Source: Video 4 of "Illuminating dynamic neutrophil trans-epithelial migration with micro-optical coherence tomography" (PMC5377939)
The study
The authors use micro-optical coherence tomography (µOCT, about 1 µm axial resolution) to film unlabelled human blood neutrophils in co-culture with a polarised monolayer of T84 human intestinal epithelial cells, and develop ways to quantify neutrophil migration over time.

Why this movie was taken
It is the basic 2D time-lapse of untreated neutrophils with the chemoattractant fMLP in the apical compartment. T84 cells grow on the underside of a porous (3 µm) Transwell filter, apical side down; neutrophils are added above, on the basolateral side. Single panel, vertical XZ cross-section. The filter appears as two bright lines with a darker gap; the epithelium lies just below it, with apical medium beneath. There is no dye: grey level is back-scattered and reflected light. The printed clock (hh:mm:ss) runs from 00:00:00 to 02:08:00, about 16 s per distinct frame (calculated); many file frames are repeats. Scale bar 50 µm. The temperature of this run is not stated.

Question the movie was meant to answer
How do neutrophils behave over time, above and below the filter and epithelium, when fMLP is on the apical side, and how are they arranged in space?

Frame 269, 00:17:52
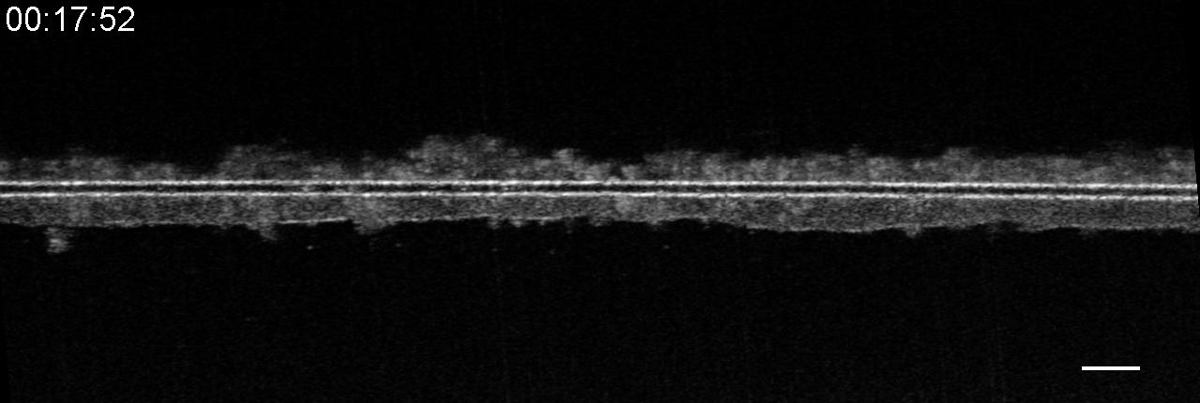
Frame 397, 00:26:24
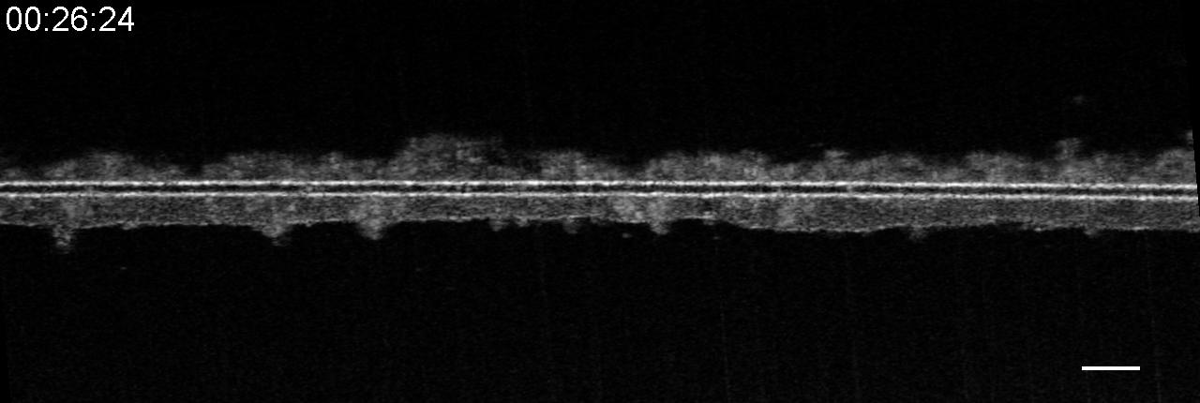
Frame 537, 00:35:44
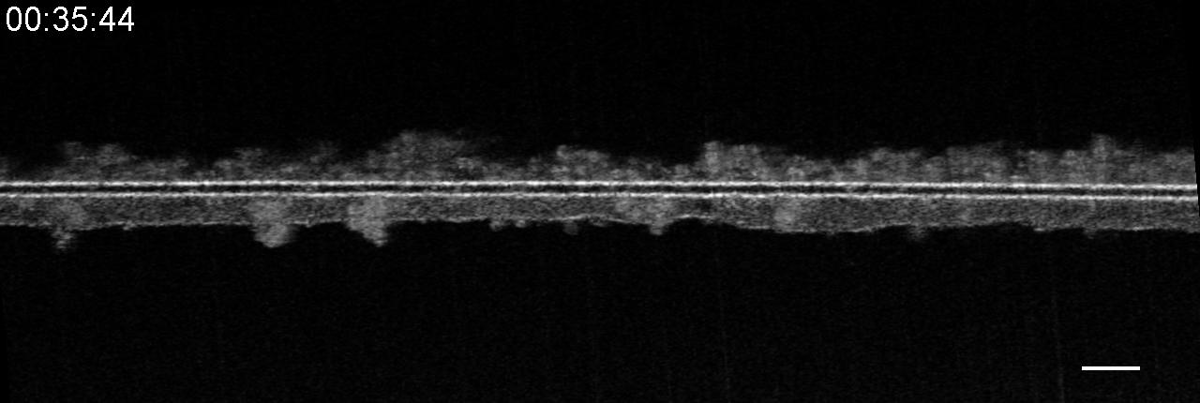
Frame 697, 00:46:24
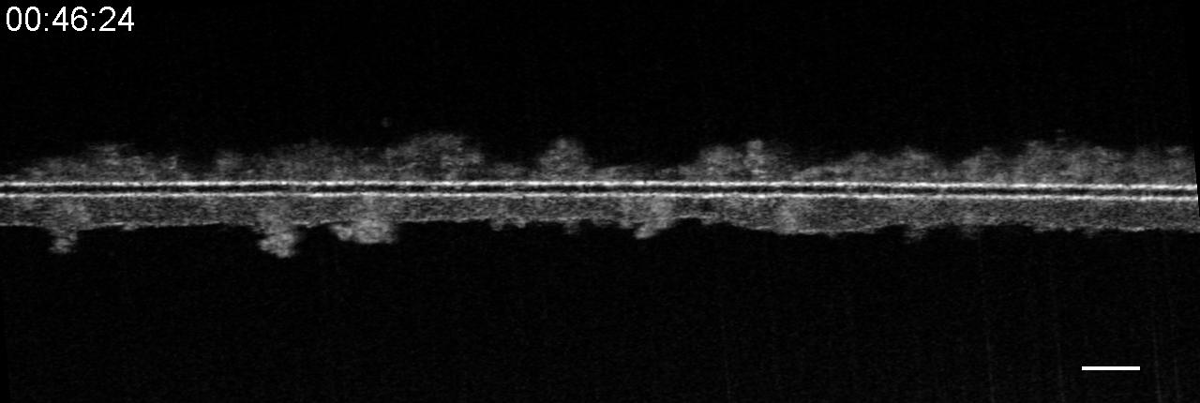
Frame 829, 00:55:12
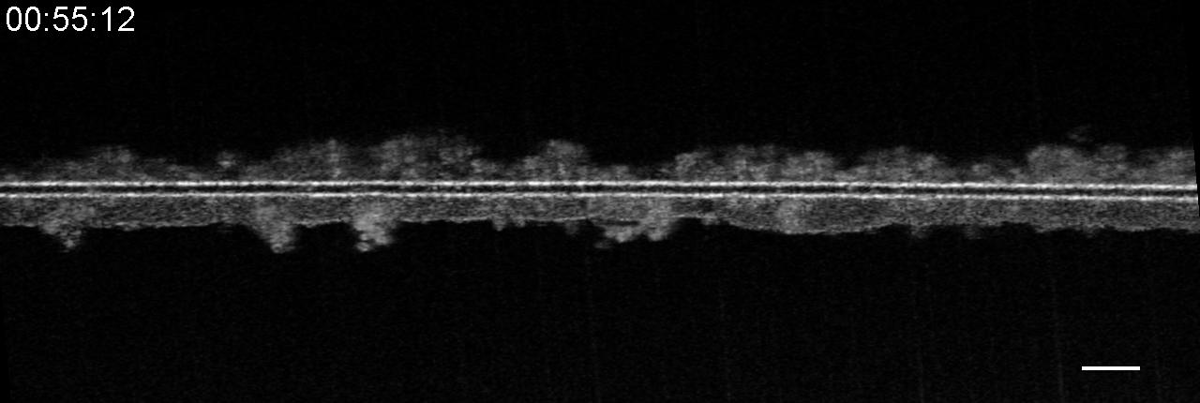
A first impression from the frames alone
Entry and exit points look laterally offset: an oblique route through the epithelium. Seen: the strongly scattering patch first appears just under the filter, while the apical bulge sits about 30 µm to one side (clearest at 00:21:52-00:26:24, estimated from the scale bar). The bright zone then slants and broadens to join the two. Only later (about 00:51-00:55) does apical material build up below the original entry patch. Inference: neutrophils may crawl sideways within or beneath the epithelium, past more than one T84 cell, to reach an exit that is already permissive. They would then open a second exit nearer the entry. The notes treat columns as straight vertical paths. Alternatives are two independent sites in one plane, or shading by the uneven layer above.

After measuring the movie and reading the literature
Two straight crossing sites, not one slanted route
At the one place examined, white blood cells that seemed to enter a gut-cell sheet at one spot and leave 30 µm to the side are better read as using two neighbouring, nearly vertical crossing sites, after which cells spread sideways along the outer surface; a single imaging plane cannot settle where each cell went.

No cell could be followed from pore to exit, and no volume data exist for this site, so the route itself is untested. What follows concerns one site in one movie.

The first reader saw neutrophils enter the T84 sheet under a thin stretch of the layer above, with the nearest apical bulge about 30 µm to one side, and proposed a slanted route. The offset is real: a patch at x~625 and a bulge at x~655-660. But the bulge has its own entry. At 8-12 µm depth there are two separate columns in 7 of 7 time windows, and both reach the filter. They remain after correcting for brightness lost above. A single centroid slides rightwards with depth only because two fixed columns change weight. The left column is vertical at first and later leans 5-6 µm, far short of 30. A motion test finds no sideways traffic in the sheet, and would have found steady traffic at 3-10 µm/min, though not a few brief crossings.

A protrusion stood near the bulge at frame 1, before any column; the paper shows similar ones on T84 without neutrophils.

The later material under the left patch does not look like a second exit. At 45-47 min a lobe joined to the right bulge reaches left, and by about 50 min cells hang beneath the left patch, for a while under a surface line with a gap.

Timing needs care. Surface relief changes in 8 of 8 segments between frames 241 and 321, and a dark pocket appears. Out-of-plane drift is the likely reason, but the filter texture I used as a fiducial also fades in Video 6, so this is less firm.

Several results go against me. The left column fades before anything leaves beneath it while the right brightens. Near the filter the right column starts later. Across the movie only 3 of 6 to 4 of 7 apical peaks lie within 10 µm of a sub-filter peak, and in Video 6 alignment is lost as the cluster broadens. So I claim nothing about other sites.

The paper reports clusters that follow each other, adhere and keep moving, not this geometry. Lateral search and shared exits are known in endothelium.

I conclude two near-vertical sites plus apical spreading (~75%). A shift of about one cell width into a shared exit remains possible (~12%).

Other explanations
1. Oblique ~30 µm route through or under the sheet (first reader). For: offset, left fade with right rise, raised bridge, later right-hand start near the filter, 5-6 µm lean. Against: right column reaches the filter; columns stay separate at three depths; no lateral traffic at 3.2-9.7 µm/min of the strengths injected. Sparse cells not excluded. ~10%.
2. Lateral spread within about one cell width at the left column's deep end. For: bootstrap lean, grains at x~637-640, first lobe near x~641. Against: absent before frame 337; lobe visibly continuous with the right column. ~35%, compatible with the best explanation.
3. Shading by the uneven layer above. For: layer thinned over the left column (-17 by frame 221), later over the right. Against: layer and sub-filter changes correlate only -0.11; columns persist after correction; the zone between lost as much layer with a smaller rise. Main cause ~7%. Display scaling unknown, so the correction is approximate.
4. Columns revealed by plane drift rather than formed. For: 8 of 8 surface segments and a dark pocket change over the same interval. Against: the filter-texture test is not specific, and brightness keeps changing after frame ~400 when relief is steadier. ~25% as main cause of the onset order.
5. Remodelling of the sheet by neutrophils rather than drift. For: Video 6 filter texture fades as well, so fading alone does not prove drift. Against: relief changes in all 8 segments, including those without clusters. ~30%.
6. Second exit opened through the sheet at the left column. Against: leftward spread, surface line with gap, though the gap has closed by ~frame 841. ~20%.

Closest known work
Nearest, opened: PMC5377939 (source): same movie; discrete clusters, following, adherence and motion after crossing. Left over: only the geometry of one site, two columns ~30 µm apart with apical spread, which is a detail of what it reports.
A check, requested as PMC5557980 and returned as "Development of a Primary Human Co-Culture Model of Inflamed Airway Mucosa" (passages read): clusters breach airway epithelium by µOCT and shed cells; no lateral route in those passages.
PMC8437435 (passages read): about half of neutrophils move laterally along an endothelial junction before crossing, and others reuse an exit; same idea, but endothelium under flow.
PMC8167051 (passages read): crawling beneath endothelium around focal adhesions with limited net displacement; different tissue, after diapedesis.
PMC6456621 (abstract only): distinct entry and exit hotspots in vessel walls; not epithelium.

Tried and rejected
Filter-interior texture as proof of plane drift: weakened, because it also fades in Video 6; I had first relied on it. "Most sites are vertical": withdrawn, only 3/6 to 4/7 aligned; the cluster at x~278 is 42 µm from a sub-filter peak in two windows and 3 µm in the third, so the automatic pairing is unstable. Attenuation correction: columns unchanged. Whole-window centroid slides up to ~30 px with depth (630 to 661, frames 221-265), but as two fixed peaks changing weight. Automatic 18-23 µm onset failed because the surface moves. Several two-Gaussian fits at the deepest levels hit bounds and were not used.

